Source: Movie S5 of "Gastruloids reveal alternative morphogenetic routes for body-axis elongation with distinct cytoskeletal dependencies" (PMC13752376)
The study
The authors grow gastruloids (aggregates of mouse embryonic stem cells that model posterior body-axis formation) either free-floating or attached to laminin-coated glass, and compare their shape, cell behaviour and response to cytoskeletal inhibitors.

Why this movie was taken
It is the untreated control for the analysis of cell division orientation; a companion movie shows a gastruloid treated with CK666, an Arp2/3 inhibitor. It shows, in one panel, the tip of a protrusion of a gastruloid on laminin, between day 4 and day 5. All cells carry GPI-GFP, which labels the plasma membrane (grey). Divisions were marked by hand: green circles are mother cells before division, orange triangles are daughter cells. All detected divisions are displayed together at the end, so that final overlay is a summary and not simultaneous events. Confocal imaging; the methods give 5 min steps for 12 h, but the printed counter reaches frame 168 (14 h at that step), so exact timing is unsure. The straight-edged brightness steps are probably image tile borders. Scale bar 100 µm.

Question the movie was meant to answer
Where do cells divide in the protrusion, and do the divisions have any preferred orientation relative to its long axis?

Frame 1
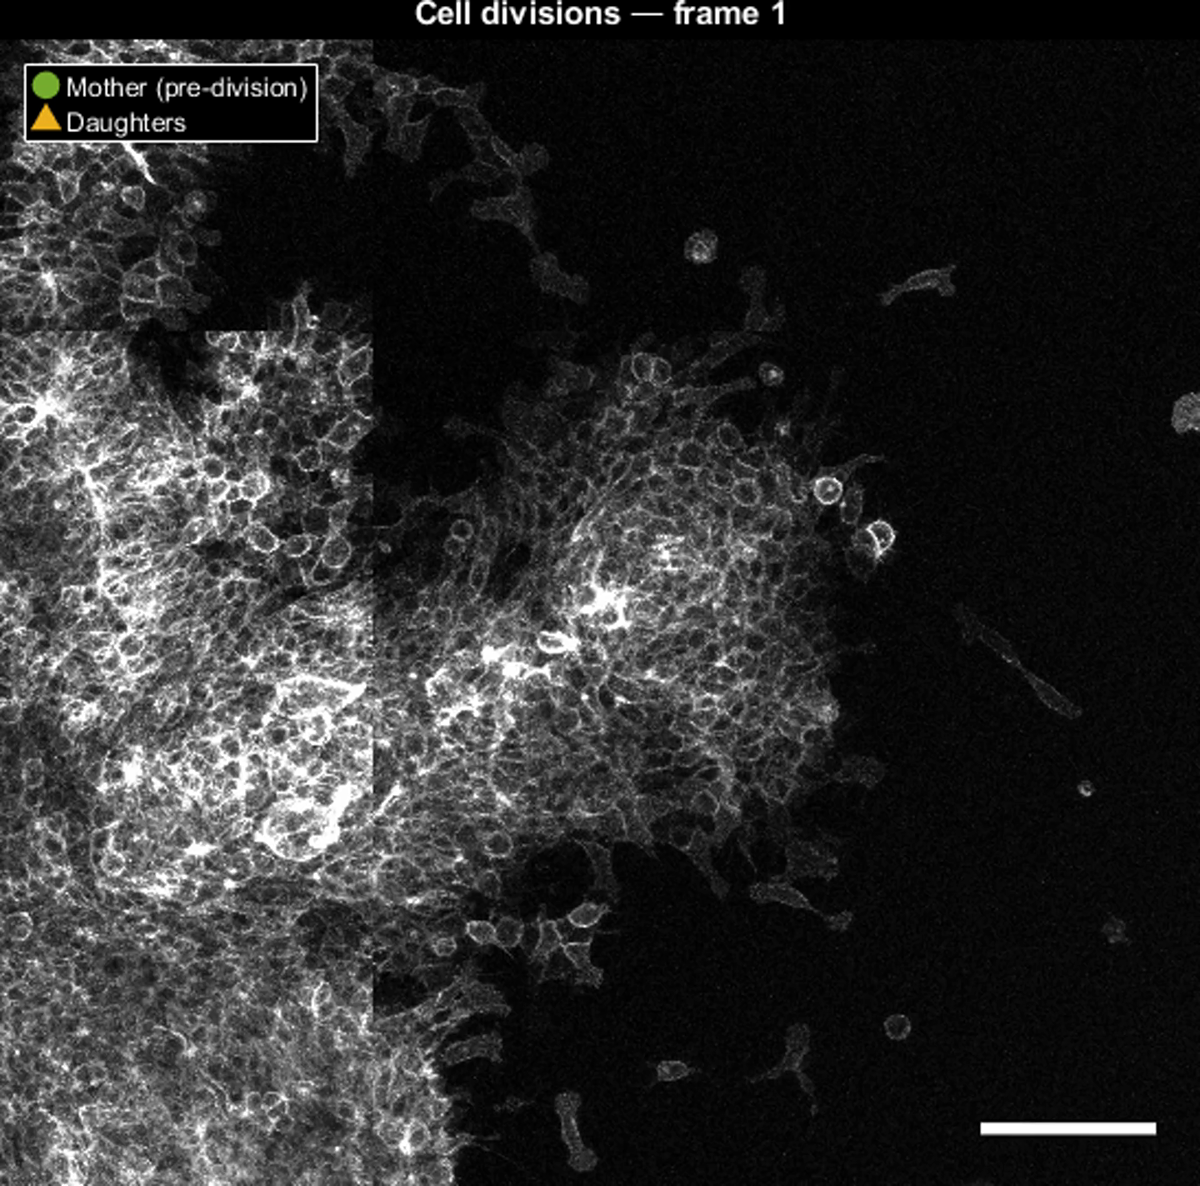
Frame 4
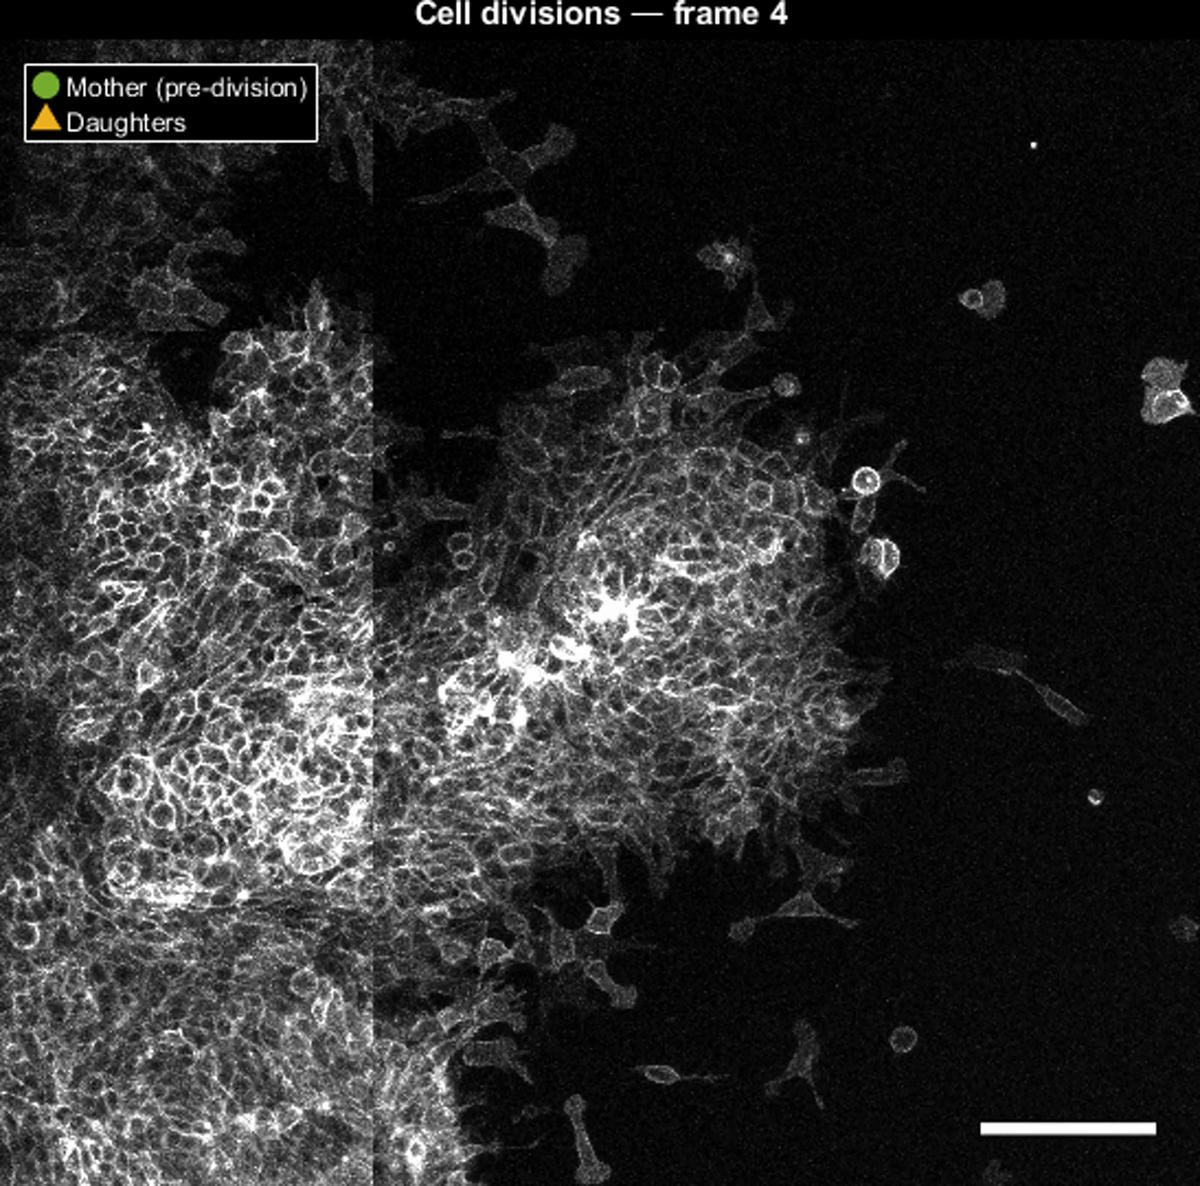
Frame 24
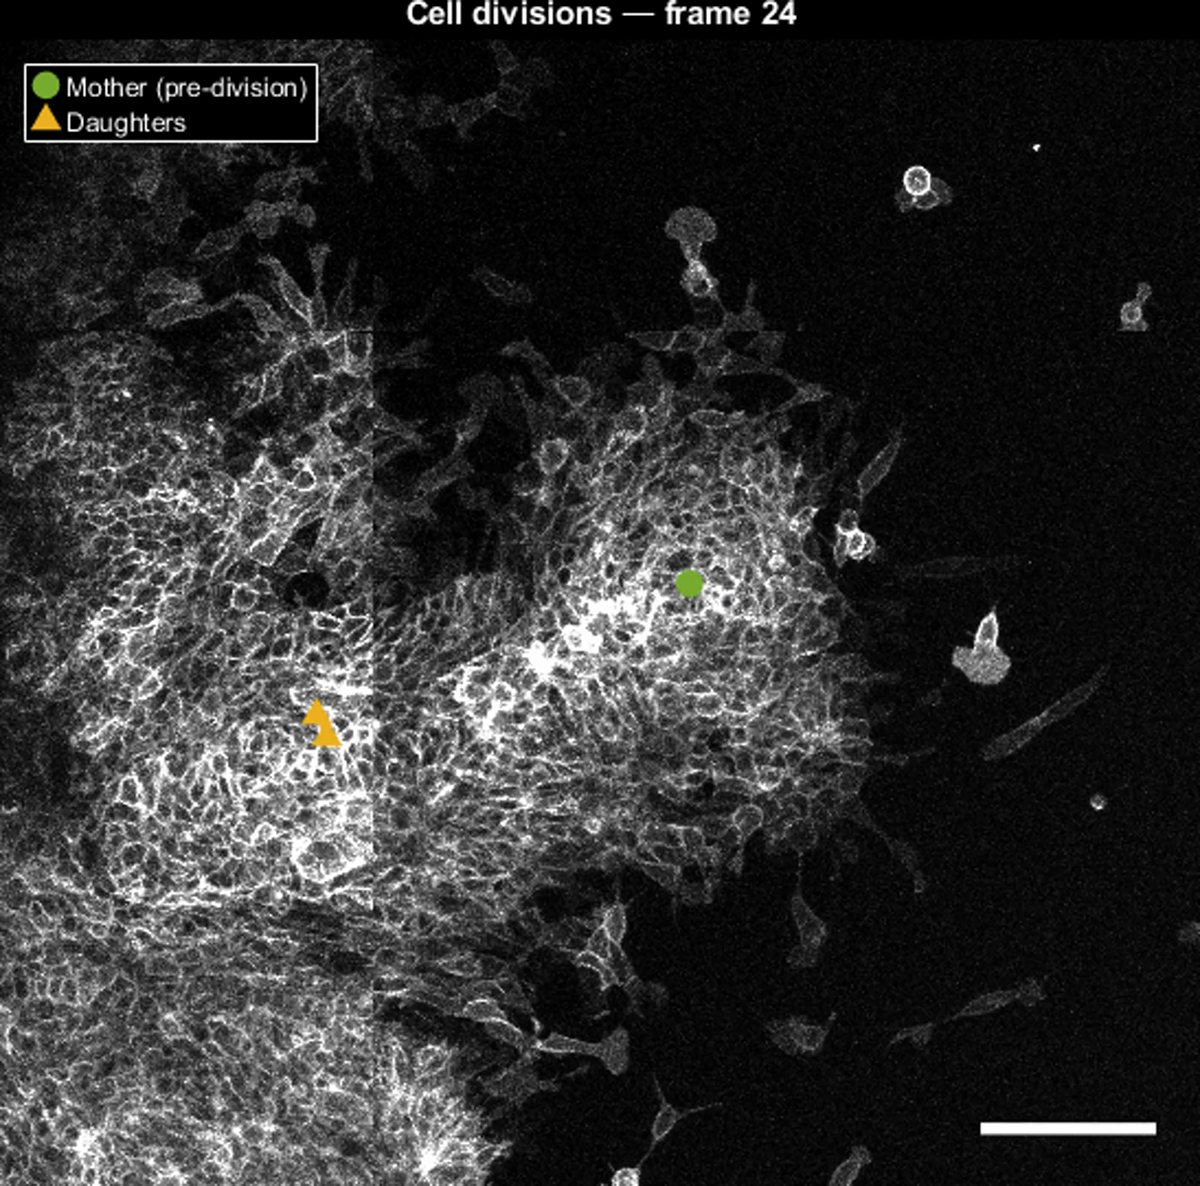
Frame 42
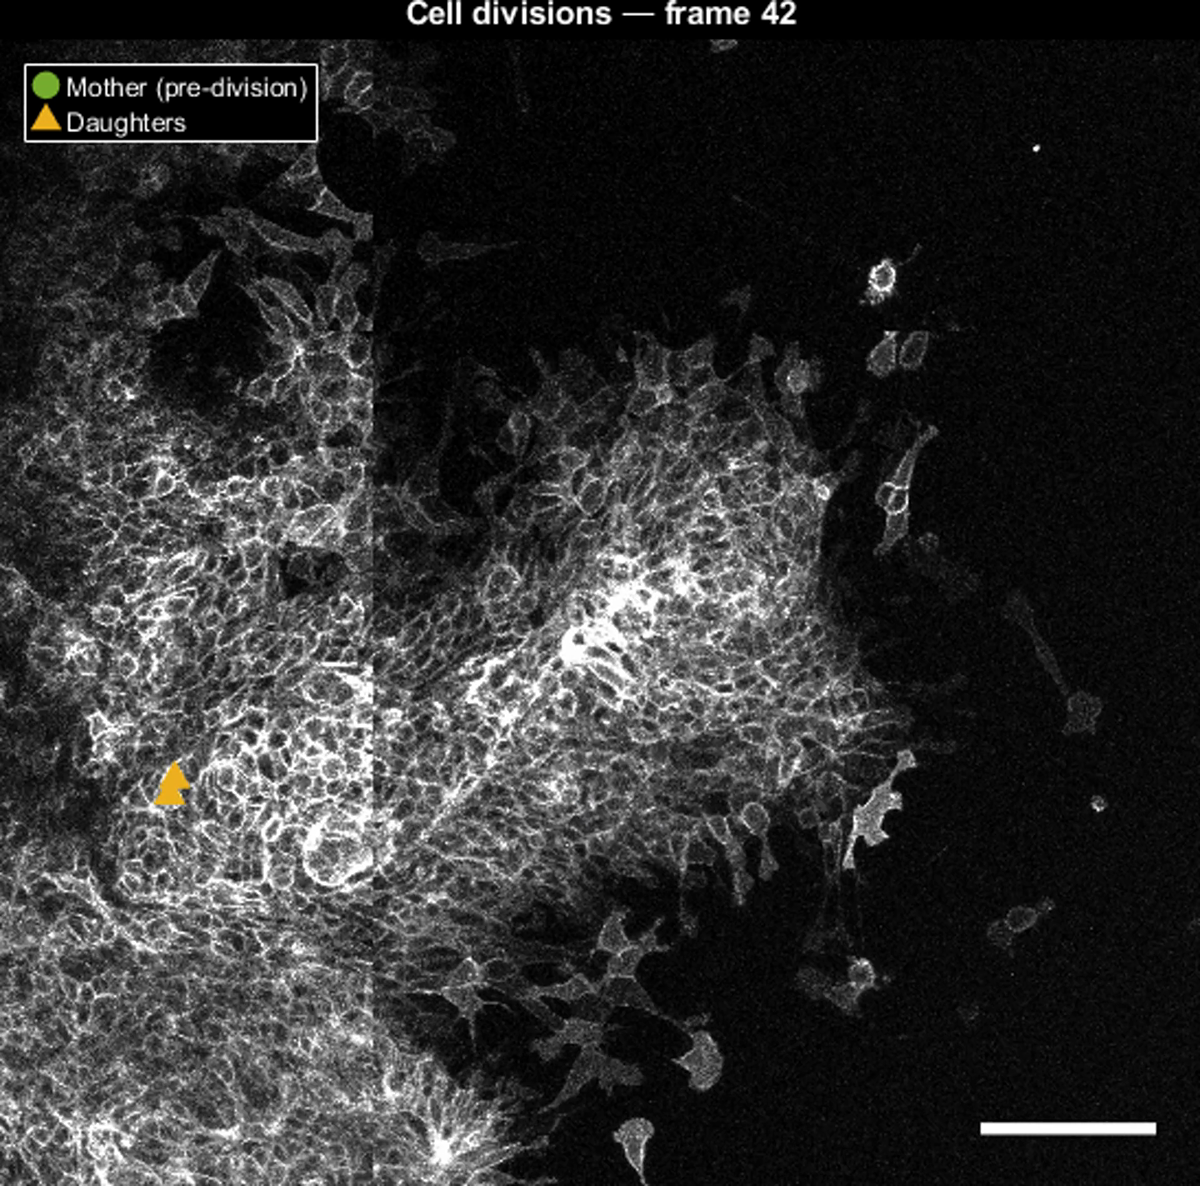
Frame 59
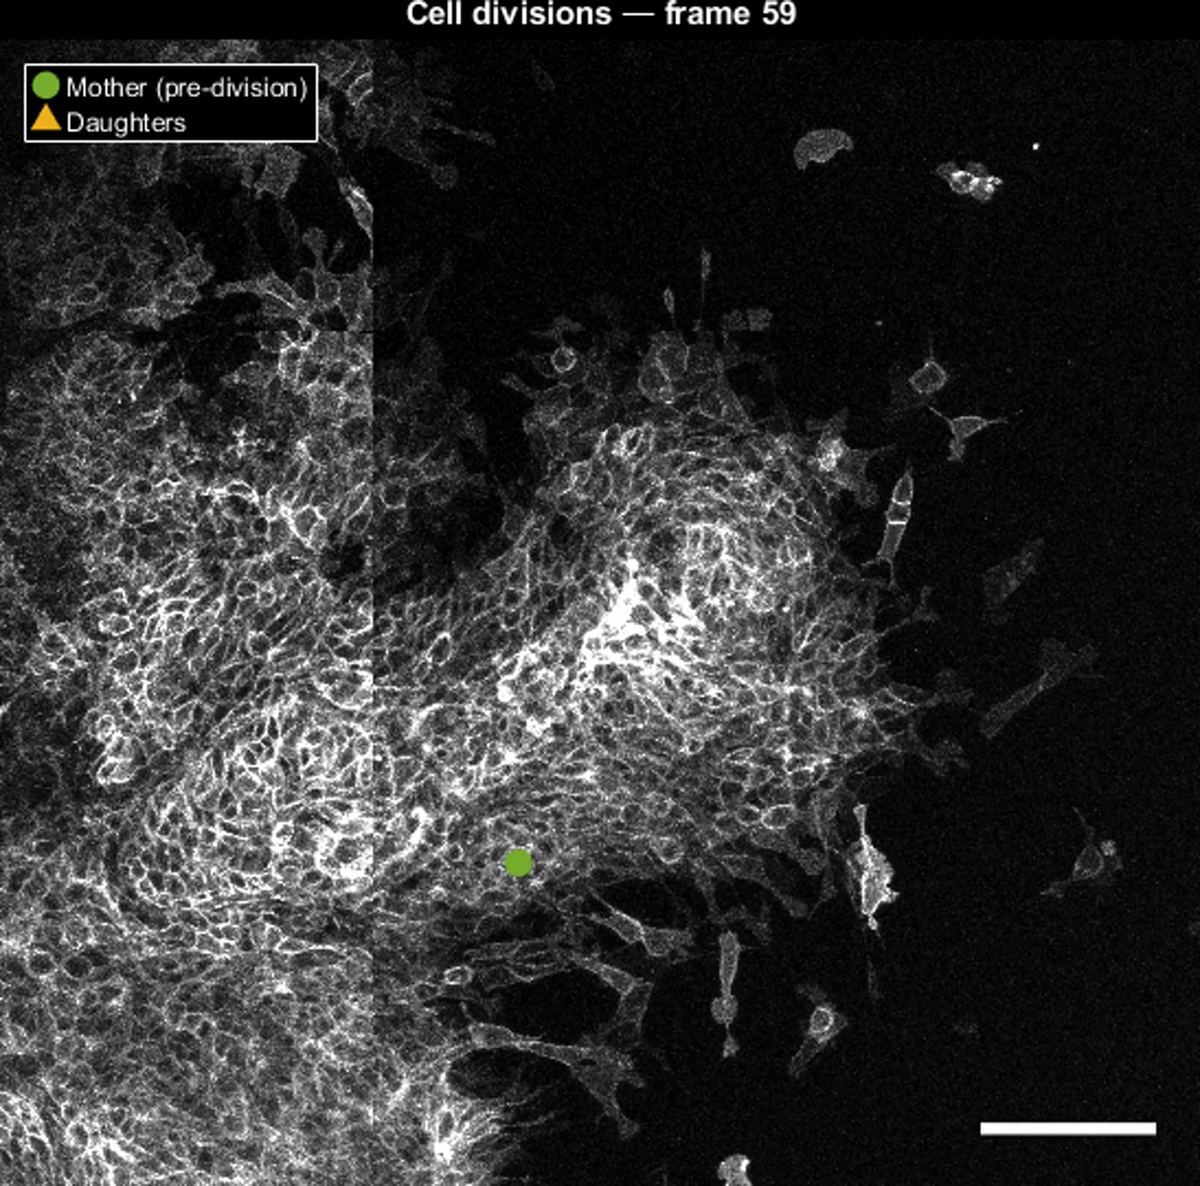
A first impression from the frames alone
A row of separate membrane-rich foci seems to join into one continuous internal interface. Seen: in frames 1-42 the GPI-GFP midline is a string of bright, separated clumps, with a distinct ring-like contour further back in the main mass. By about frame 73 a line links them, by 114-121 it is nearly continuous, and by 139-167 the neck holds a smooth rod with two edges. Established: several epithelia make one lumen by fusing small apical foci or rosettes, and GPI-anchored proteins can be enriched apically. Inference: the untreated protrusion may build a tube-like midline by joining rosettes while it elongates, a process separate from the division question. Slow tissue tilt, or a deeper structure entering the focal plane, could give a similar sequence.

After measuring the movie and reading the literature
Two bright segments join inside one gastruloid protrusion
In one protrusion of one mouse gastruloid on laminin, a bright-edged pouch and a bright patch ahead of it come to look like one continuous line; this resembles small epithelial pockets merging, but neither the join in depth nor the tissue type has been tested.

The decisive tests are missing. Whether the line is truly built, or was already continuous at another depth, needs the z-stack; whether it is an apical surface or a lumen needs markers. Neither is available, and the one check of repeatability came out against: one joining event, in one of three untreated protrusions examined (one in S5, none of two in S2), and in none of the five other movies.

What is seen: the movie was made to map division angles, but the middle of the protrusion changes strongly. At the start there is a closed bright contour at the neck base and a row of membrane-rich clumps ahead. At the end the neck holds a smooth two-edged rod. There are no splices, and the structure moves with the tissue.

The first reader's sequence needs correcting. The early clumps travel into the dome and do not make the rod. The rod comes from the basal ring, which opens into a pouch at frames 48-76, and from a new bright segment that appears ahead of it around frames 60-70. The gap between them falls from 35 px (20 um) at frame 60 to 18 px at 110 and is gone by 114-118. Tracking shows that the pouch tip and the front of the segment stay about equally far apart (107 to 103 px), so the gap becomes bright rather than being pulled shut.

Several measurements speak against a simple gradual merger. The gap re-widens between frames 80 and 100 in a narrow band, some threshold choices leave small gaps at 122, bridge brightness is flat until 110 and then jumps, and the number of bright pieces does not fall steadily. These fit a structure entering the plane nearly as well.

The leading explanation, by inference, is that epithelial pockets with a shared membrane-rich face grow and merge. Radially arranged cells, a contour that begins closed, and E-cadherin in streams of other samples agree with it; the grey interior shows no open lumen. CK666 gastruloids have similar foci that stay separate, but with one sample no drug effect can be claimed.

The passages of the paper read do not mention it; main figures could not be viewed. The process has a clear precedent: mouse axial mesoderm rosettes coalesce into cysts and tunnels elongated along the axis, and free gastruloids carry E-cadherin islands to their tip. What remains new is only the setting, an attached protrusion, and only if the join is real in depth. The authors' 2 um z-stacks would be the first test.

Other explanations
1. A structure already continuous at another depth enters the imaged plane or projection (about 38%). For: a single displayed panel, depth handling of this movie not stated, bridge brightness flat then rising within about ten frames, gap re-widening in the midline band, no approach of the outer landmarks. Against: two segments persist about 50 frames before joining, nearby cells stay equally sharp by eye, and the line then persists for about 50 frames. The posted movie cannot exclude it.
2. A fold or cleft between two cell sheets rather than an apical surface (about 10%). For: two-edged, wavy, grey fill; other long thin lines nearby after frame 120. Against: starts as a closed ring and compact foci with radial cells.
3. Imaging artefact: tile border, bleaching, saturation, repeats (about 2%). Against: 1-2% of strip pixels saturated, no repeats, structure moves with the tissue away from the fixed tile edge. The tile edge does cut the ring before about frame 70.

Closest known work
Nearest, opened (passages): PMC10247533. Mouse axial mesoderm makes rosettes with central junctional/apical polarity; lumens appear and clusters coalesce live (17.8 events per movie) into cyst- and tunnel-like structures, the larger lumens often elongated along the AP axis. Same: separate foci to an elongated continuous structure over hours. Differs: embryo, markers, intercalation into surface endoderm.
Opened (passages): PMC9033300. Islands of E-cadherin cells in free gastruloids flow to the tip and form an endoderm-like region. Same: discrete islands carried tipward. Differs: free-floating; no lumen or line in the passages found.
Not opened (abstract opening): PMC11620743. Mouse and human secondary neurulation form a single lumen, not coalescing ones as in chick; a neural reading would not match the mouse embryo.
Left as new: only the setting (a protrusion on laminin), and only if the join is real in depth.

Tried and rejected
Counting bright components (24-50, no steady fall) does not support a falling number of foci. Fraction of axis above threshold: no trend. Micron scale in a check wrong, replaced in a check. Flank band failed as a negative control. That the two outer landmarks are drawn together was rejected (107 to 103 px). That the early clumps build the neck rod was rejected. A drug effect of CK666 was not claimed: one sample, and the untreated S2 protrusions lack the line too.

